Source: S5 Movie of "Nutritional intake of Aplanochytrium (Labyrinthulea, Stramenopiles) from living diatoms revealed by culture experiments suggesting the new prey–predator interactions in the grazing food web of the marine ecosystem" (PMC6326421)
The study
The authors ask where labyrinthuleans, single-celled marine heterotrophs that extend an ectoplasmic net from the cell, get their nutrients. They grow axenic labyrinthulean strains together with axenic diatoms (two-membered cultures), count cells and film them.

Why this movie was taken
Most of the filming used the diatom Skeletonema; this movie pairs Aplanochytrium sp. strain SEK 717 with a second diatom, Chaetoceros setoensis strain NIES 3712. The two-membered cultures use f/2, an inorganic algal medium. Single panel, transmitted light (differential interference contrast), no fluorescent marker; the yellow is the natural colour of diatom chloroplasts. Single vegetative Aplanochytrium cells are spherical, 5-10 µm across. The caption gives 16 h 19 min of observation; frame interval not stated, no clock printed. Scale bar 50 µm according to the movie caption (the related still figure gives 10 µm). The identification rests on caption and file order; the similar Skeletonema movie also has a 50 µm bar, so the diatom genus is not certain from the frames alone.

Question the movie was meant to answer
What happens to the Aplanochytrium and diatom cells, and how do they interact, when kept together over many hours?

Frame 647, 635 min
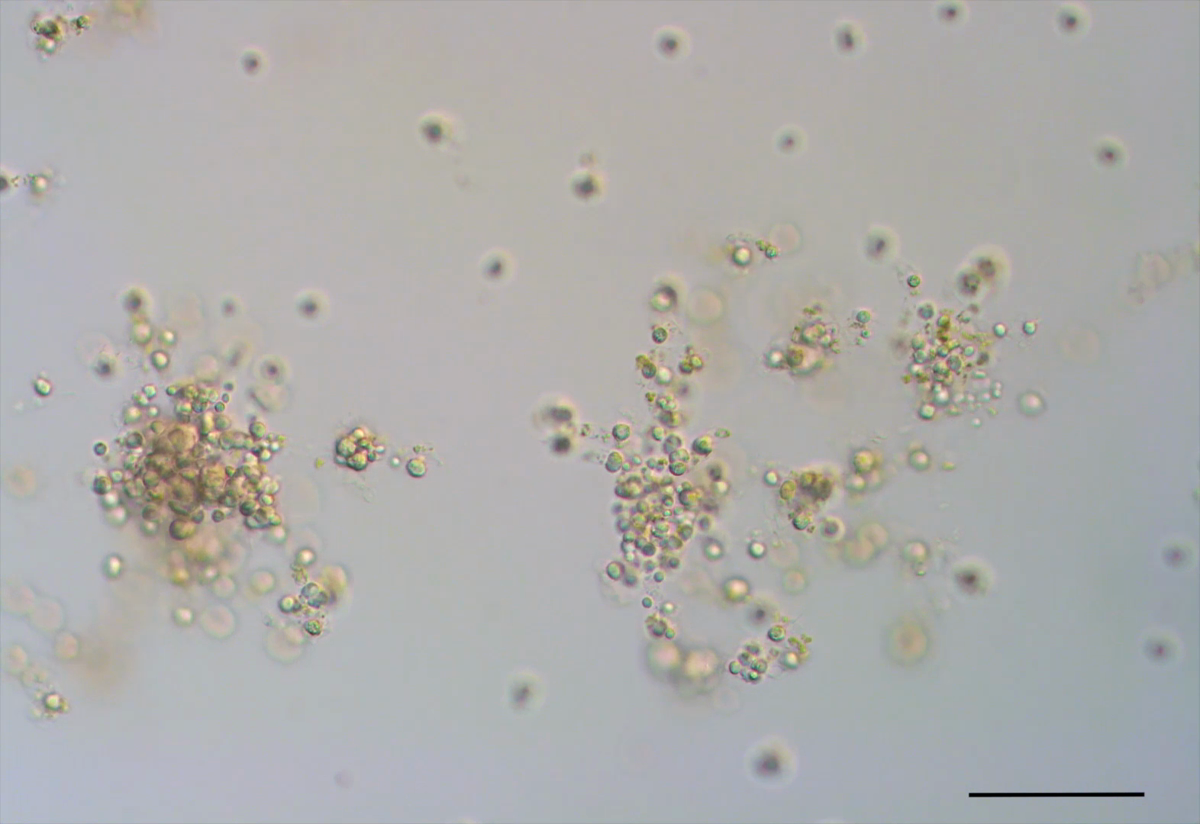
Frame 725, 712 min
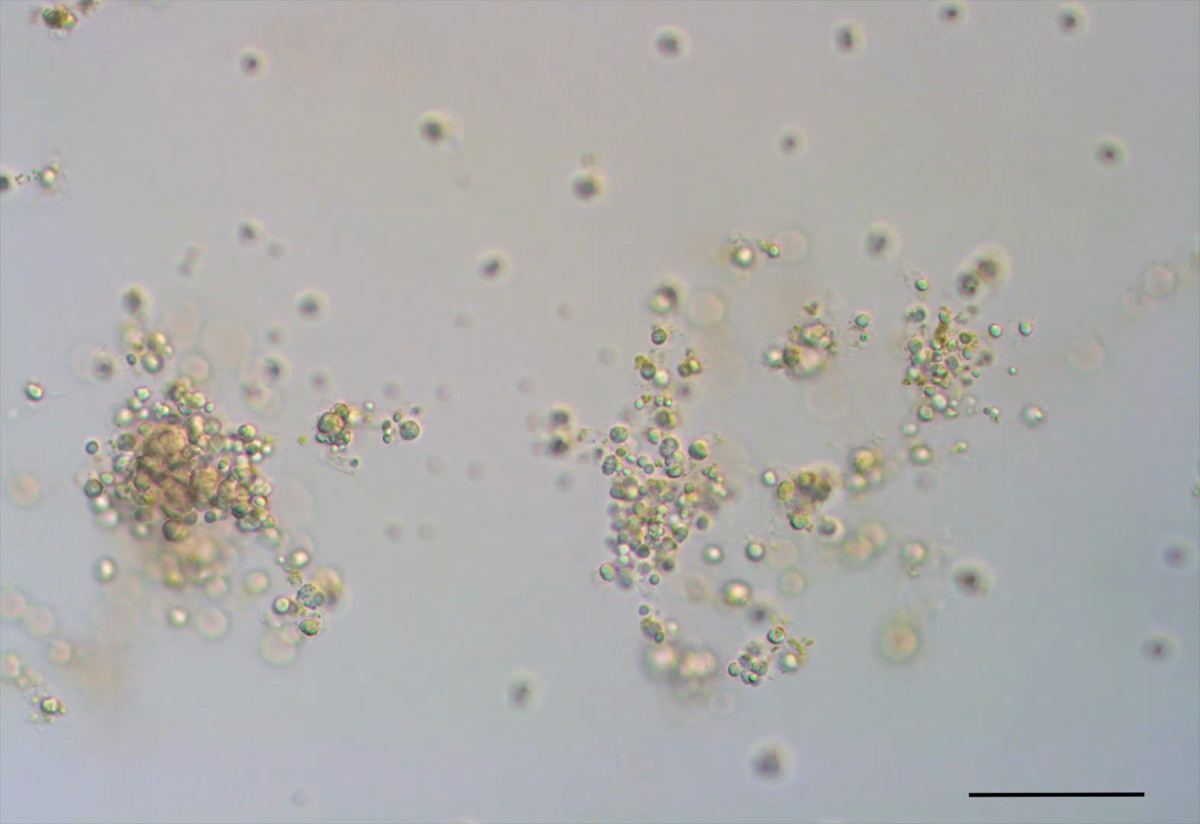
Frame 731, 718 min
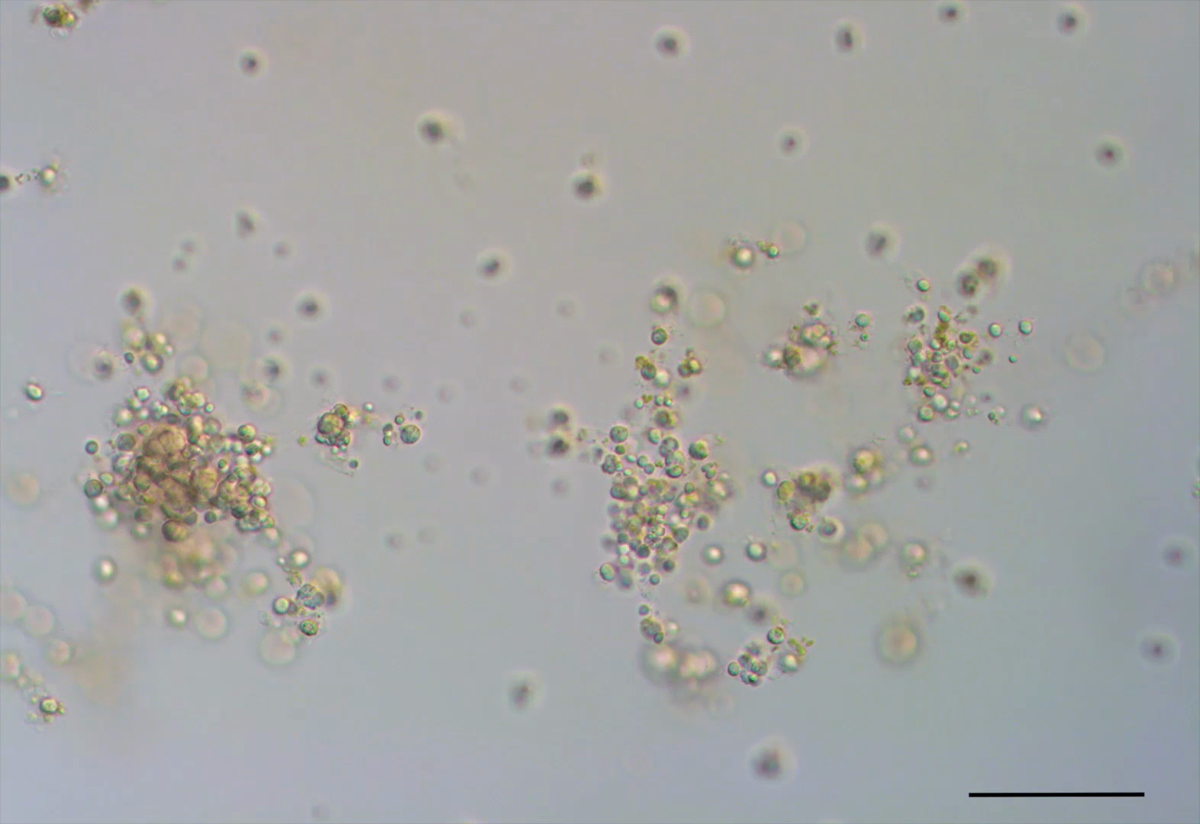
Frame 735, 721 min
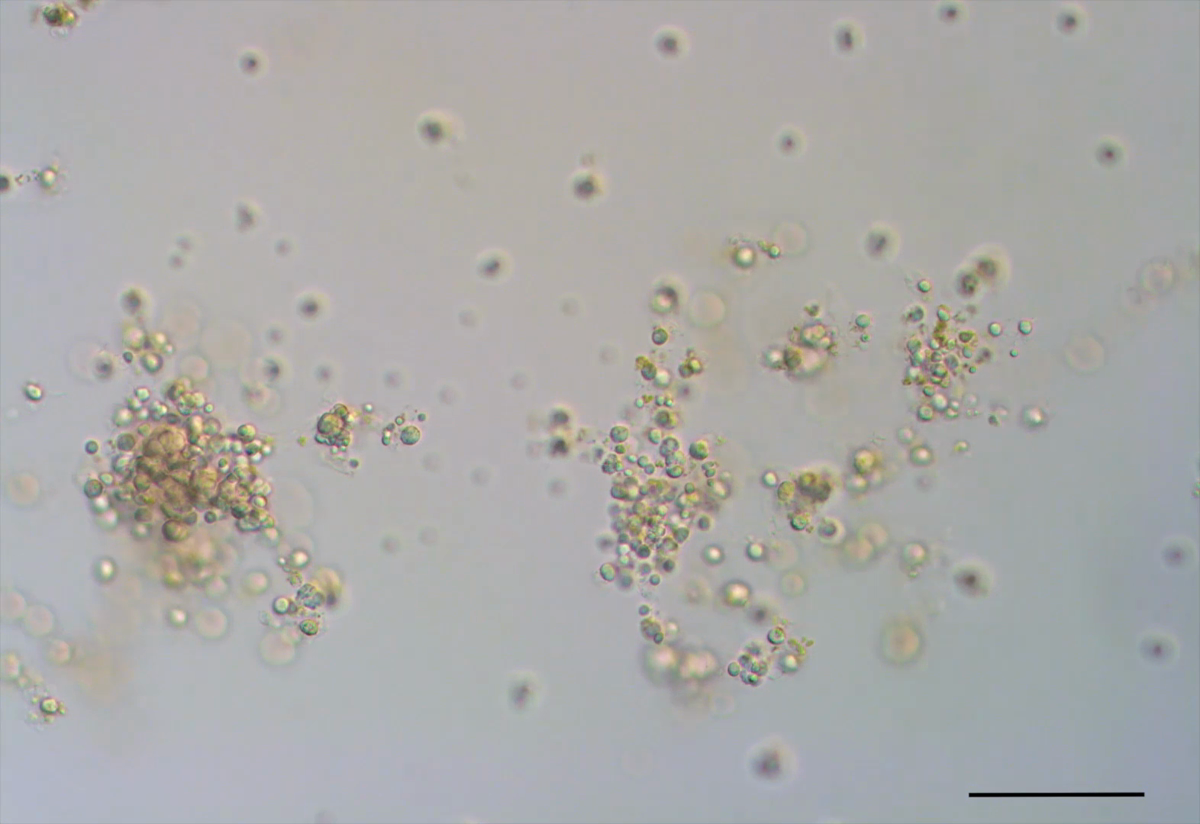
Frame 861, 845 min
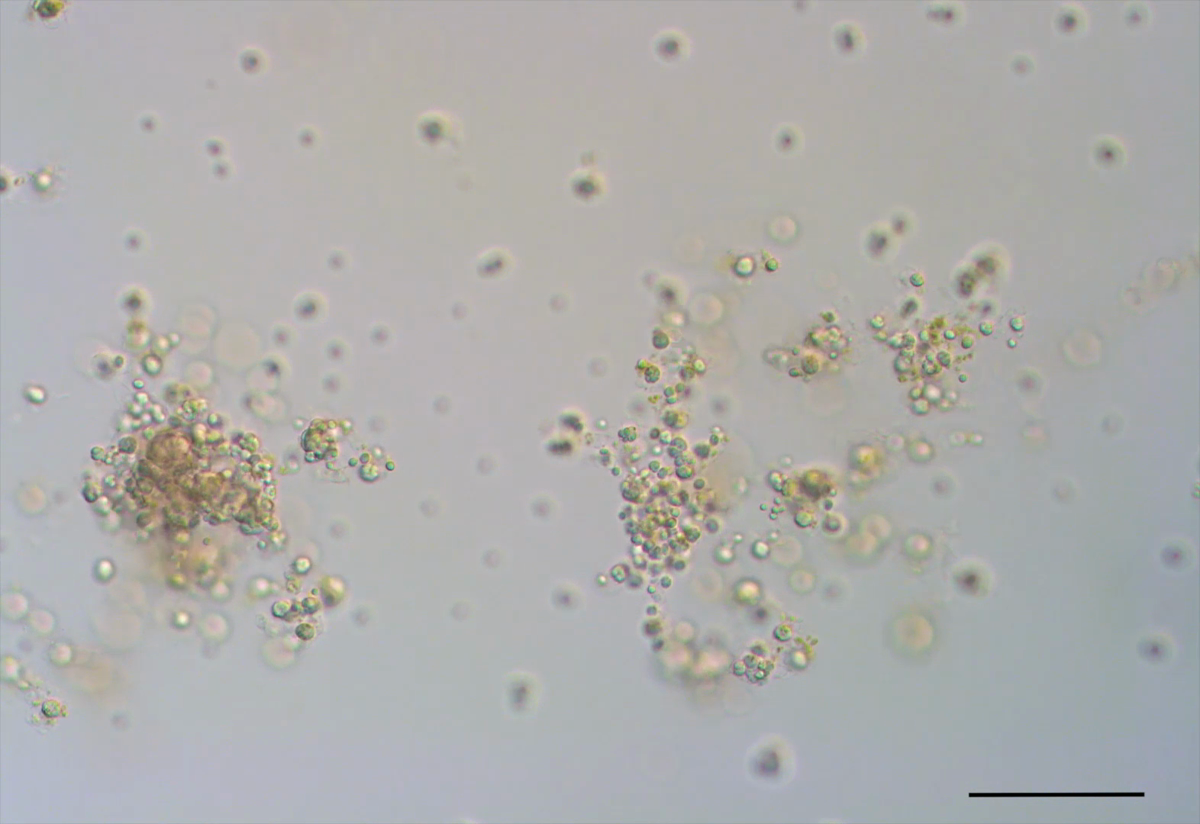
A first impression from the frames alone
Two apparent tempos of cell division: slow cleavage into about four, and later rapid break-up into many small bodies. Frames: one central-cluster sphere takes from about 625 to 769 min to go from two lobes to about four parts that loosen. Beside the left clump, other cells go from partitioned sphere to scattered small bodies in roughly 40 min (about 885 to 926 min), and one right-hand body breaks up within minutes near 604 min. Inference: the cells may use two programmes, a slow division in place while food lasts and a fast sporulation afterwards, or one programme that stops at different cell sizes. The background does not describe a switch. The caveat is that early partitioning in the fast cases may have been hidden by blur.

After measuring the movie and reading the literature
Slow cell cleavage, then quick spore release
The two apparent speeds of division are probably two stages of one process, slow cutting-up and then quick spore release, but only two of the fourteen cells looked at could be timed from start to finish, so two separate modes are not ruled out.

The decisive test, many cells timed from first cleft to release with spore number and nuclei, could not be run. Of 14 cells looked at, 2 could be timed at both ends. Whether durations fall into two groups is therefore untested.

The events the reader described are partly there. In the slow case, a round body with a crescent beside it sits in the crowded cluster from about frame 600 to 701, then comes apart over about 40 minutes. The two lobes may be overlapping bodies and the number of products cannot be counted. The quick cases are quick mainly because their beginnings are unseen. The right-hand body is blurred until just before its small bodies leave. The cell beside the left clump shows internal texture as soon as it is sharp and releases about an hour later. Another loses and regains its texture with focus. That is 3 of 3 quick cases with a hidden start.

The two fully timed cells, both late in the movie, took about 140-170 and 85-100 minutes. A third took at least 70 minutes before it was lost. So late cells are not all quick. Against my reading, one cell in fair focus looks round until about frame 861 and is scattered or lost by 901-911, and may be a quick case. Another separates into few parts and is not seen to reach many. Cells with lines or granules for hours cannot be counted as cleaving. My automatic texture and size measures failed.

Other movies show the order of events in one cell each. In S1, a cell with a few lobes is later divided into many small parts, over about 350 minutes, or 250 from the first clear seams. In S4, a sporangium with facets in the first frame cleaves for about 90 more minutes and then empties in about 20. These 2 cells, with 2 in the test movie that go from few clefts to many parts, favour one process with a slow stage and a quick last stage, about 70% likely. They do not prove that every cell follows it. No cause was tested.

The source paper reports this process: fed cells enlarge, become sporangia, cleave and release aplanospores. It times one sporangium and does not discuss variation. S2 Fig, the figure for this movie, shows chloroplast shrinkage only. I found no published two-tempo claim. What is left as new is a detail of timing in 2 cells; the idea of two programmes is not supported, though not excluded.

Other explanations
(1) Two programmes, few-part division and many-spore sporulation: about 15%. FOR: H ends in few bodies while B and D give many; J may be quick. AGAINST: 2 of 2 fully timed cells, both late, were slow; few-part passes to many-part within one cell in S1 (1 cell) and here (B, N). Needs nuclei, spore counts and durations; not possible here. (2) One programme whose duration and spore number vary with mother size: about 30%, as a refinement of the best explanation and not an alternative to it. FOR: a dozen or so spores in D against about 30 in paper Fig 4. AGAINST: size test failed. (3) Some long durations are overestimates, because seams are vacuoles, granules or overlapping cells: about 40% for E and for the early part of the slow cell. FOR: C is granular throughout. AGAINST: B and H visibly separate. (4) Faster division once food runs out: about 10%. FOR: detections in the upper field rise from 24 (frame 897) to 54 (frame 961). AGAINST: more release is not faster cleavage; the count includes defocused bodies; 2 of 2 late timed cells were slow.

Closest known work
Nearest: PMC6326421 (source, opened): same strain, same cleavage followed by release, one timed sporangium in Fig 4. Left as new: only that visible cleavage can last about 85-170 min in 2 cells here and longer in 1 S1 cell; a detail. PMC13685785 (opened by keyword): newly released aplanospores are unicellular and uninucleate, vegetative cells about 10 um or more; no cleavage timing in the passages returned. PMC12221091 (opened by keyword): Aurantiochytrium, a zoospore-forming relative; growth into a zoosporangium, cell division from about 6-8 h. Moro et al. 2003, cited by the source: not opened. Six searches gave no paper on two division tempos in Aplanochytrium.

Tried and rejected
Texture index as a cleavage clock: failed its positive control. Automatic diameter: unreliable, so no size scaling. Upper-field spot count: weak support only, counts diatoms and defocused bodies. Template tracking lost N after about 905 and D after about 899; later positions not used. First extra-cell script crashed, rerun. My earlier statement that durations form a continuous range without two groups is withdrawn: 2 full timings cannot show it.

